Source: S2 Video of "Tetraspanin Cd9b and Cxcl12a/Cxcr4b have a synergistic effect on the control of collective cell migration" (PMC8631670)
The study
The authors make zebrafish mutants for the two Cd9 paralogues, cd9a and cd9b, and test what these membrane proteins do in the posterior lateral line primordium, a group of about 100 cells that travels together along the horizontal myoseptum of the flank towards the tail and leaves behind cell clusters that become sense organs (neuromasts).

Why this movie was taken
To watch the primordium live in a cd9a; cd9b double knockout embryo (cd9 dKO); a separate movie shows wild type. The embryo carries cldnb:gfp: GFP (green) under the claudin b promoter, expressed in the primordium and newly deposited neuromasts. The anaesthetised embryo lies on its side in agarose; confocal z-stacks through the depth of the horizontal myoseptum, 20x objective. Single panel, no printed clock or scale bar. The caption gives 30–36 hours post fertilisation, one image per minute, 360 min; the file has only 223 frames, so the true time per frame is uncertain.

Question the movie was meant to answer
How do the primordium's movement, shape, internal organisation and deposition of cells proceed over time in an embryo lacking both Cd9 paralogues?

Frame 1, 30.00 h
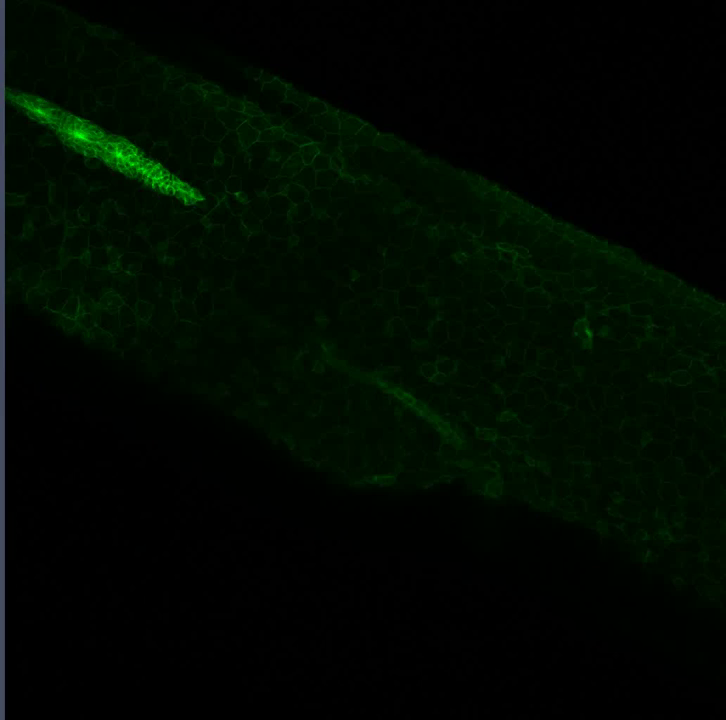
The posterior lateral line primordium is a cohesive epithelial group that migrates along the flank while building the organs it will leave behind. In other work, its cells follow a stripe of Cxcl12a along the myoseptum. Leading cells sense it through Cxcr4b, and trailing cells remove it with Ackr3b, so the group makes its own gradient. Wnt activity keeps the leading cells mesenchyme-like and proliferative; Fgf signalling behind them drives cells to constrict apically into rosettes, the future neuromasts. Cd9 proteins organise adhesion molecules and other receptors in the membrane, so losing both could weaken traction, cohesion, guidance or rosette assembly and deposition.

At the start, the double mutant's primordium is assembled and intact: cldnb:gfp outlines tightly packed cells in an elongated body tapering to a narrow tip that points tailward. Two bright foci within it probably mark apical membranes gathered at rosette centres, so Cd9 is not strictly required to form a compact, patterned group. Its rear meets the edge of the field, so any cells already deposited are out of view. Skin cells express the reporter weakly, and the faint ventral tube is probably the pronephric duct nearing the cloaca. Speed and deposition cannot yet be judged.

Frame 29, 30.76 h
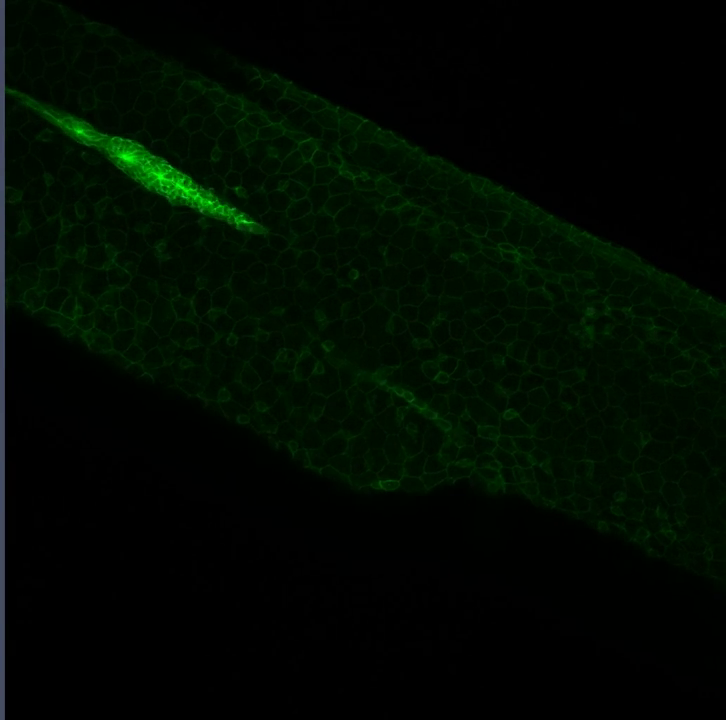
The double-mutant primordium migrates persistently tailward as one group, so neither Cd9 paralogue is strictly required for traction or directional guidance. Its tip advances fairly steadily by about a third of the initially visible body length, with no pause or veering; without a scale, a firm clock or the wild type, a modest speed defect remains possible.

The trailing end is beginning to lag. A fainter third focus lies behind the two noted earlier, probably another rosette centre. It still moves forward, but more slowly than the one ahead, so their spacing widens and a narrow waist forms between them. This fits the first step of deposition: in other work, trailing cells with low Wnt and chemokine activity slow while the front keeps pulling. It has not stopped or separated, so deposition is not complete. The tip travels farther than the rosettes behind it, drawing the leading region into a longer taper, probably as leading cells extend forward.

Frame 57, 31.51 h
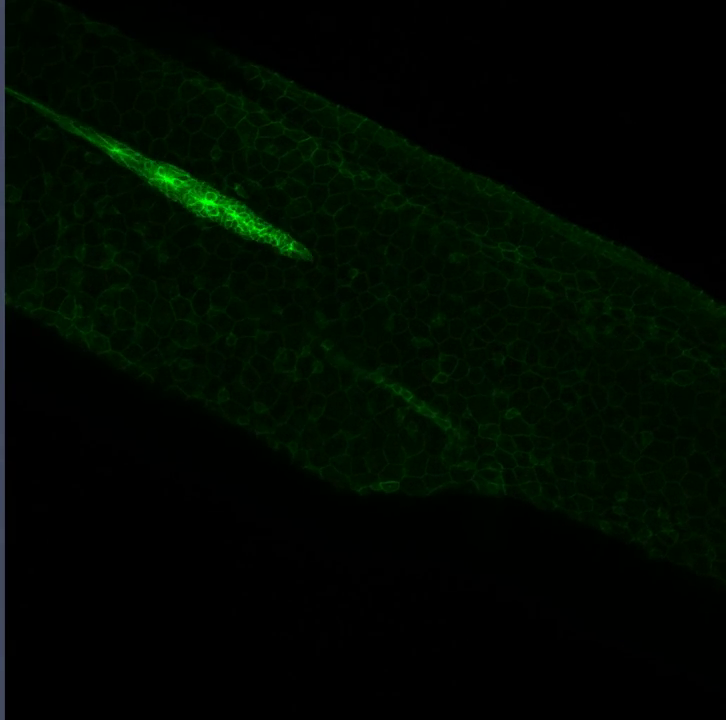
The double-mutant primordium keeps pulling steadily tailward as one cohesive body, so traction and guidance persist without Cd9. Its tip advances about a fifth of the visible length along the same straight path.

The trailing rosette is losing speed. It starts the interval at more than four-fifths of the tip's pace and ends it at about three-fifths, while the rosettes ahead hold theirs, so the first steps of deposition are continuing. Its waist with the rosette ahead has become a smoother taper, so slowing comes before any visible separation. Behind it, the cells form a longer, thinner strand reaching out of view, as if drawn out between the moving group and something already left behind. These are probably future interneuromast cells, still adhering under tension.

Within the body, rosette centres move slightly apart, and a further focus becomes distinct ahead of the leading one. This is probably a new rosette assembling by Fgf-driven apical constriction, which would replenish those nearing deposition, although cells shifting through the focal depth could also brighten it.

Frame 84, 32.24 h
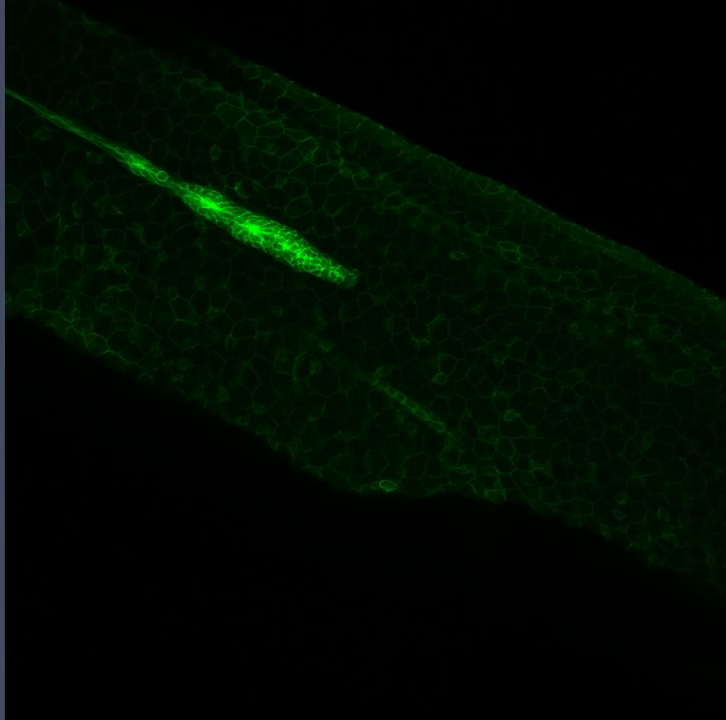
The double mutant's primordium is now letting its trailing cells go. The rear cluster slows from about three-fifths to little more than a third of the tip's pace, still creeping forward, while the rosettes ahead continue at an almost unchanged pace. The bridge between them narrows to a thin neck, so tension is probably stretching the remaining contacts. The cluster is slim and still connected, so it could become a small neuromast or stay as interneuromast cells. From about 32.1 h one cell at the cluster's front edge, beside the neck, rounds into a sphere while keeping its place. It is probably entering mitosis, so cells being released can still proliferate.

The front advances at nearly its earlier pace for most of the interval. A flattened, wedge-shaped cell at the very tip then gives way to rounder cells, and the blunted front slows by about a third near the end. The rosettes now match the tip's average pace, so the leading region is no longer lengthening. Leading cells may be extending less forward. The rosette centres remain distinct, so internal organisation survives the release without Cd9.

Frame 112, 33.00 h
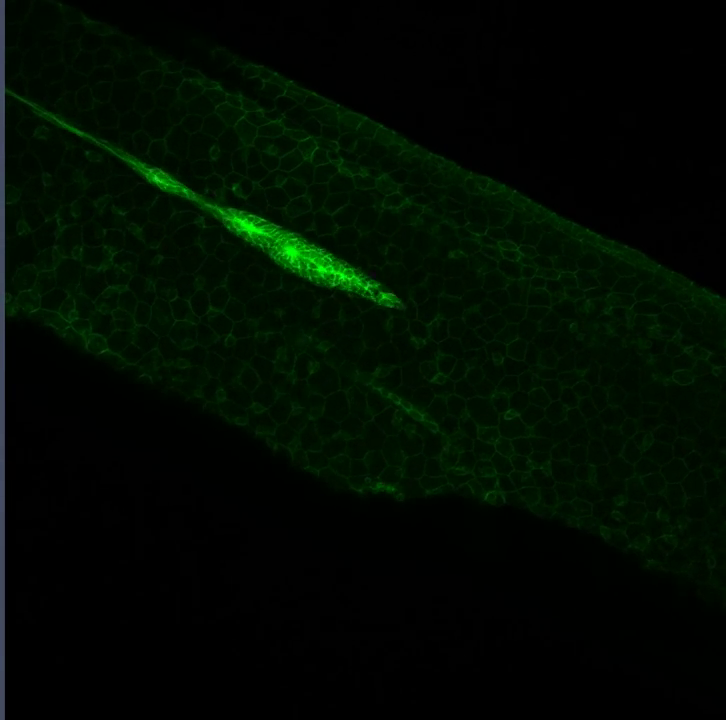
The double mutant's primordium keeps migrating while its trailing cluster falls further behind. The rounded cell at the cluster's front edge divides early in the interval, at about 32.3 h: a new boundary cuts it into two daughters, which soon flatten back among their neighbours. Cells being released therefore still complete division without Cd9.

The cluster creeps forward at about half the rosettes' pace, probably pulled along or still weakly motile. The neck stretches into a thin strand without breaking, so cell contacts bear this load. The cluster becomes a more distinct spindle around a bright focus, consistent with a small future neuromast.

The leading tip slows at first to about three-fifths of its usual pace while the rosettes keep coming, then it speeds up, overtakes them and sharpens. The blunting was therefore transient, probably a brief lapse in leading-cell protrusion, and the steady rosettes suggest that cells behind the tip also generate traction. In other work, cells along the primordium, not only leaders, extend lamellipodia (PMC7688310). The two rear rosettes keep their spacing, and cells radiate clearly around the middle one, so apical organisation persists.

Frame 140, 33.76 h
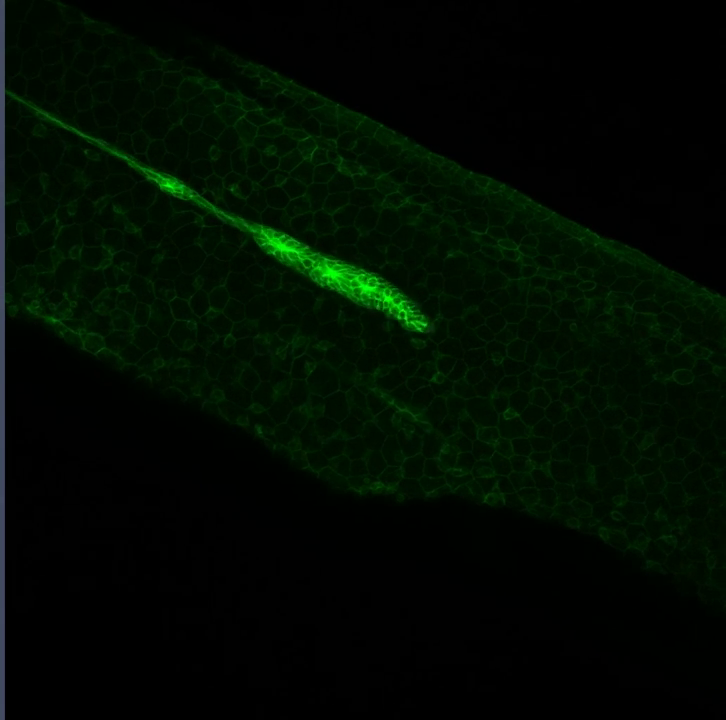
A cell at the very tip of the double mutant's primordium divides, and the front nearly stalls while it does so. The pointed tip shortens into one rounded cell by about 33.2 h. It stays round for several frames, then is replaced within a single frame, at about 33.4 h, by two smaller cells side by side, and the front broadens around them. The reporter shows no chromosomes, but rounding followed by two daughters is what mitosis looks like. A rounding cell withdraws its protrusions, which probably explains why the tip falls to roughly half the rosettes' pace or less. As the daughters spread, the tip regains its speed. This lapse therefore need not reflect Cd9 loss.

The rosettes behind keep moving, so the primordium shortens at the front. The front also bends slightly ventrally, without turning the group off its path.

The focus ahead of the middle rosette becomes more distinct, supporting the assembly of a new rosette, and the rear two spread slightly apart. The trailing cluster averages about a third of the rosettes' pace and comes practically to rest by the end, so deposition of this first unit is nearly complete. Its strand lengthens but holds, keeping future interneuromast cells linked.

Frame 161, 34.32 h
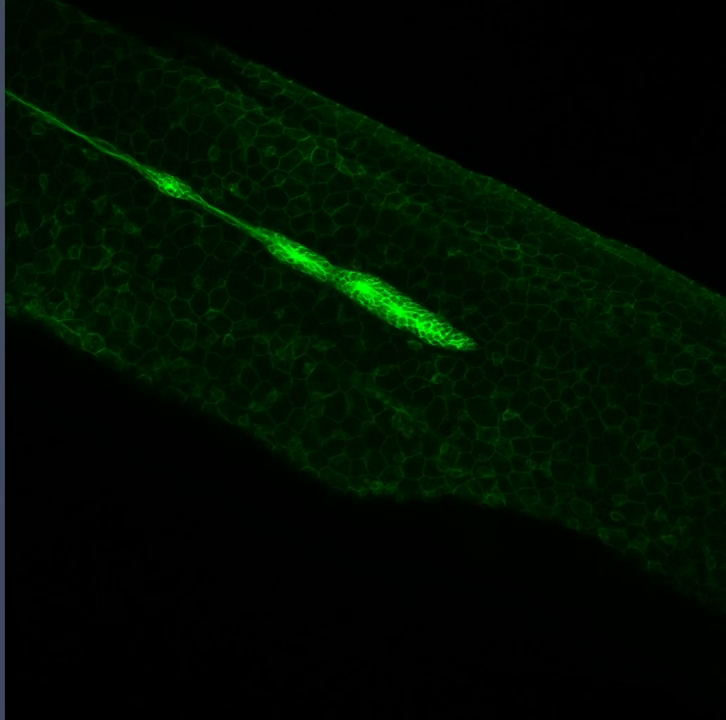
The double mutant's primordium is starting to release its next rosette while the previous cluster rests. The trailing cluster does not move measurably, so it now appears deposited, a small group still joined to the primordium by a thinner strand that has not broken.

The rearmost rosette in the body now slows, covering about half the distance of the middle one. A notch appears between them and deepens into a waist, probably as trailing cells lose drive while those ahead keep pulling. Both rosettes keep bright centres, so release proceeds between organised units rather than by the body fraying. The rear rosette still creeps forward, so its deposition is not complete.

The front recovers: the tip advances steadily, outpaces the rosettes and sharpens, and the body lengthens by about a fifth. The near-stall thus ended once the tip cell had divided and its daughters had spread, which fits division as its cause without proving it. Directed traction and sequential deposition continue without Cd9.

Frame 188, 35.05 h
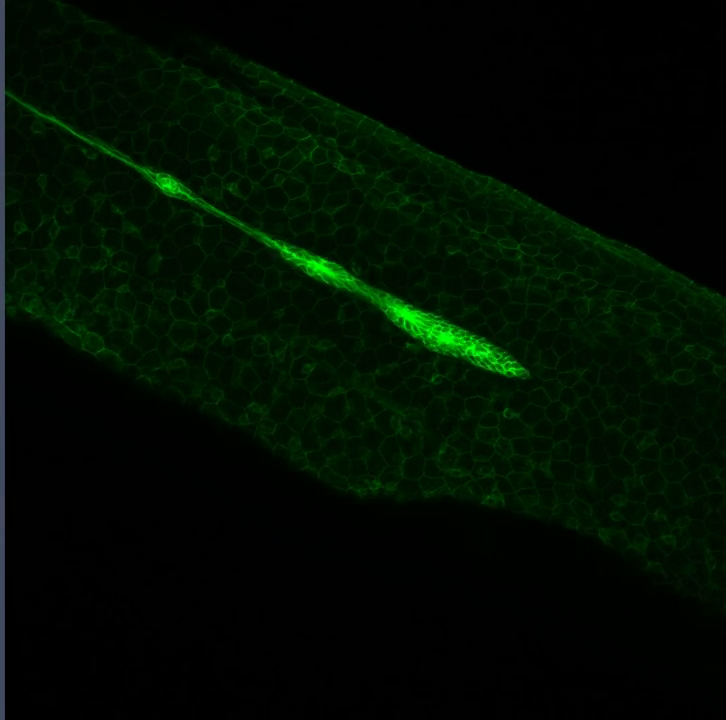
The double mutant's primordium is pulling away from its next rosette, so a second deposition is under way without Cd9. The rear rosette still creeps tailward at roughly half the pace of the rosettes ahead. The waist between them has drawn out into a slender bridge of elongated cells, which are probably future interneuromast cells stretched between the slowing unit and the advancing front. The rear rosette narrows but keeps its bright centre, so its apical organisation probably survives this pull.

The earlier cluster stays in place, supporting my reading that it is deposited. It looks rounder and more compact, perhaps as its cells settle into a small neuromast, and its strand to the primordium lengthens without breaking.

The tip advances without another stall, slightly outpacing the rosettes behind it. It blunts briefly without slowing, then sharpens, so blunting does not always mean lost traction. At least two foci persist in the leading body, leaving organised units for later deposition.

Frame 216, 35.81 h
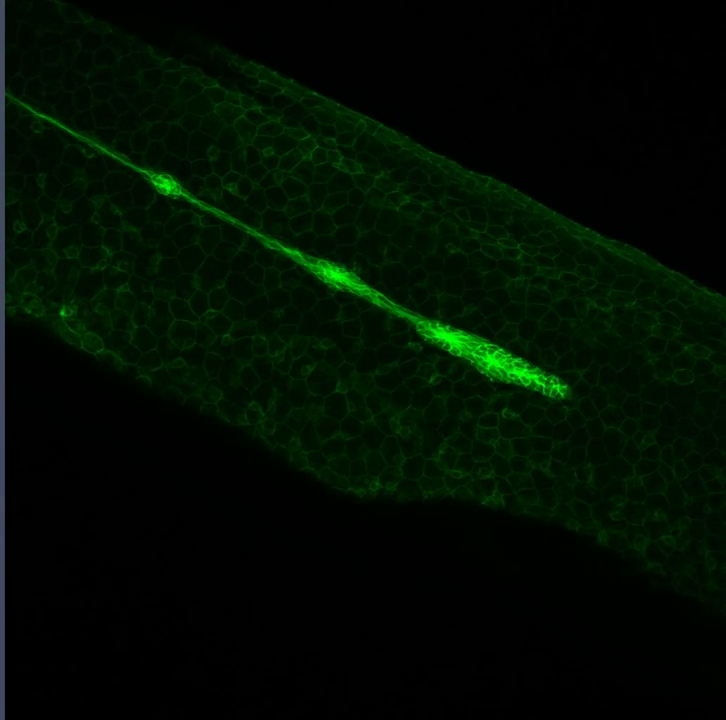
The double mutant's primordium has nearly freed its second unit. The rear rosette creeps at about a third of the pace of the rosettes ahead, down from roughly half, and the waist stretches into a long bridge a few elongated cells wide. These cells, probably future interneuromast cells, keep their contacts under the pull without Cd9. The rear rosette stays compact around its bright centre, so it is being released as an organised unit, though it has not stopped.

The first cluster holds its place and looks rounder, with individual cells outlined around its centre, which supports its settling as a small neuromast.

The leading body keeps two distinct rosette centres. These advance slightly faster than the tip, so the region ahead of them shortens and the tip blunts into a few rounded cells, again without a stall. Leading cells are probably protruding less, or preparing to divide, while cells behind help carry the group forward. Whether the pace or the deposition spacing is altered still needs wild type.

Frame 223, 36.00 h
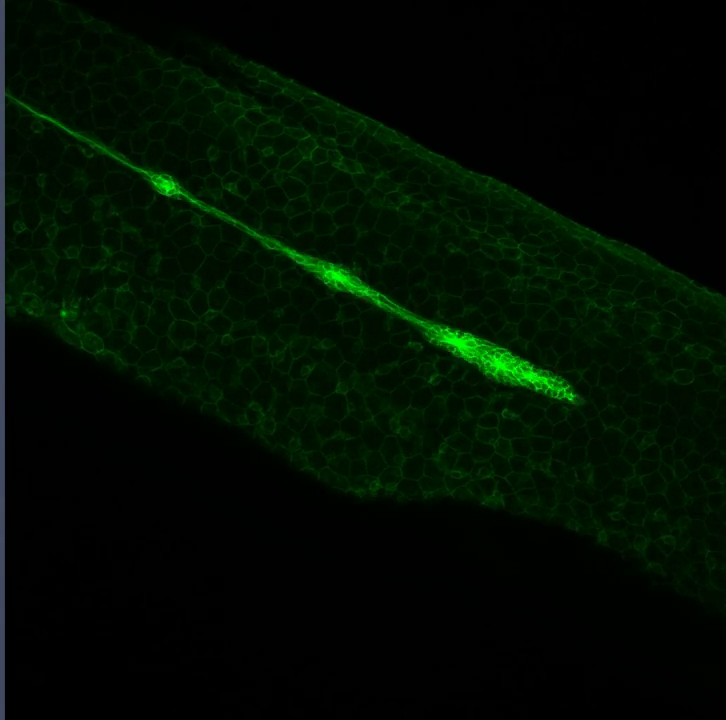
The double mutant's primordium is leaving its second unit almost at rest while the leading body keeps migrating. Over this short interval the rear rosette barely shifts, while the two rosettes ahead and the tip advance together at a similar pace. The bridge therefore lengthens and thins to a few elongated cells, still unbroken, so deposition is nearly complete but final arrest is not shown. The first cluster stays put, as expected for a deposited small neuromast.

The blunt front begins to taper again, and a faint extension appears just ahead of the tip, probably a leading cell renewing its protrusion. As before, the blunting passes without a stall.

Across the movie, an embryo lacking both Cd9 paralogues keeps directed migration, rosette organisation and sequential deposition linked by a continuous cell strand. Cd9 is therefore not strictly required for any of these here; subtler changes in speed, shape or deposition spacing need the wild type and a reliable clock to judge.

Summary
The posterior lateral line primordium migrates as a cohesive epithelium. In other work, Cxcl12a sensing pulls it tailward (PMC7688310), Wnt activity maintains its front, and Fgf signalling builds rosettes behind, whose rearmost members slow and become neuromasts. This cd9 dKO primordium starts intact and tapered, with apical foci probably marking rosette centres (30.00 h). It follows a nearly straight path throughout, its tip advancing about twice the initially visible body length.

A small trailing rosette lags from 30.76 h, loses more speed from about 31.2 h, creeps on, and rests by about 33.7 h. It grows rounder both while slowing and after stopping. One of its cells rounds up and divides (32.1–32.3 h). The front slows modestly at about 32.2–32.5 h and nearly stalls at about 33.1–33.5 h, when a tip cell rounds and divides; the rosettes keep moving and the tip then recovers. The next rosette slows from about 33.9 h, and by 36.00 h it is almost at rest, connected to the leading body by a bridge of elongated cells. A further focus ahead of the older rosettes suggests replenishment. Two rosettes remain in the leading body, and the connecting strand never visibly breaks.

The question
The movie answers much of it for this embryo. Directed migration continues (tip position, 30.00 to 36.00 h) with two brief slowings of the front. The body stays compact, alternates between tapered and blunt, and is shorter after shedding its rear rosette (33.76 versus 36.00 h). Rosette-like foci persist (31.51, 33.76, 36.00 h). Deposition is sequential: one cluster arrests, and a second has nearly done so (35.05, 36.00 h). Cd9a and Cd9b are therefore not strictly required for these processes.

The paper's wild-type movie shows the same sequence: steady advance, two deposits joined by an unbroken strand, and a tip cell that rounds and divides while the front slows. Tip advance per frame is nearly the same in both movies, and skin cells are of similar size, so a gross speed defect is unlikely in this window. Uncertain frame intervals and one embryo each leave a modest delay, or one arising before 30 h, undecided.

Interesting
1. The rosettes advance while the tip nearly stalls (33.1–33.5 h), so traction is probably distributed along the group, as lamellipodia on leading and rosette cells in other work suggest (PMC7688310). The division is clear, and the matching wild-type event makes a Cd9-specific cause unlikely; that division causes the stall is inferred. A nuclear marker with mosaic membrane labelling, or blocking mitosis, in both genotypes would test it.

2. The first deposited cluster covers much less area than the second unit (36.00 h), whereas the two wild-type deposits end nearly equal. The mutant's two units also lie about a fifth closer together than the wild-type pair. Cd9 loss might alter how many cells each deposit receives and when, but the second unit is still stretched and creeping, and individual variation could explain both. Counting nuclei and spacing per deposit in mutants and siblings would distinguish these.

3. The first cluster shortens and widens from spindle to rounded, beginning while it still creeps and continuing after it stops (32.24–36.00 h), while its strand persists. Falling tension or active apical constriction could explain this. I am confident of the rounding only. Laser-cutting the strand and measuring recoil, alongside myosin imaging, would separate the two.

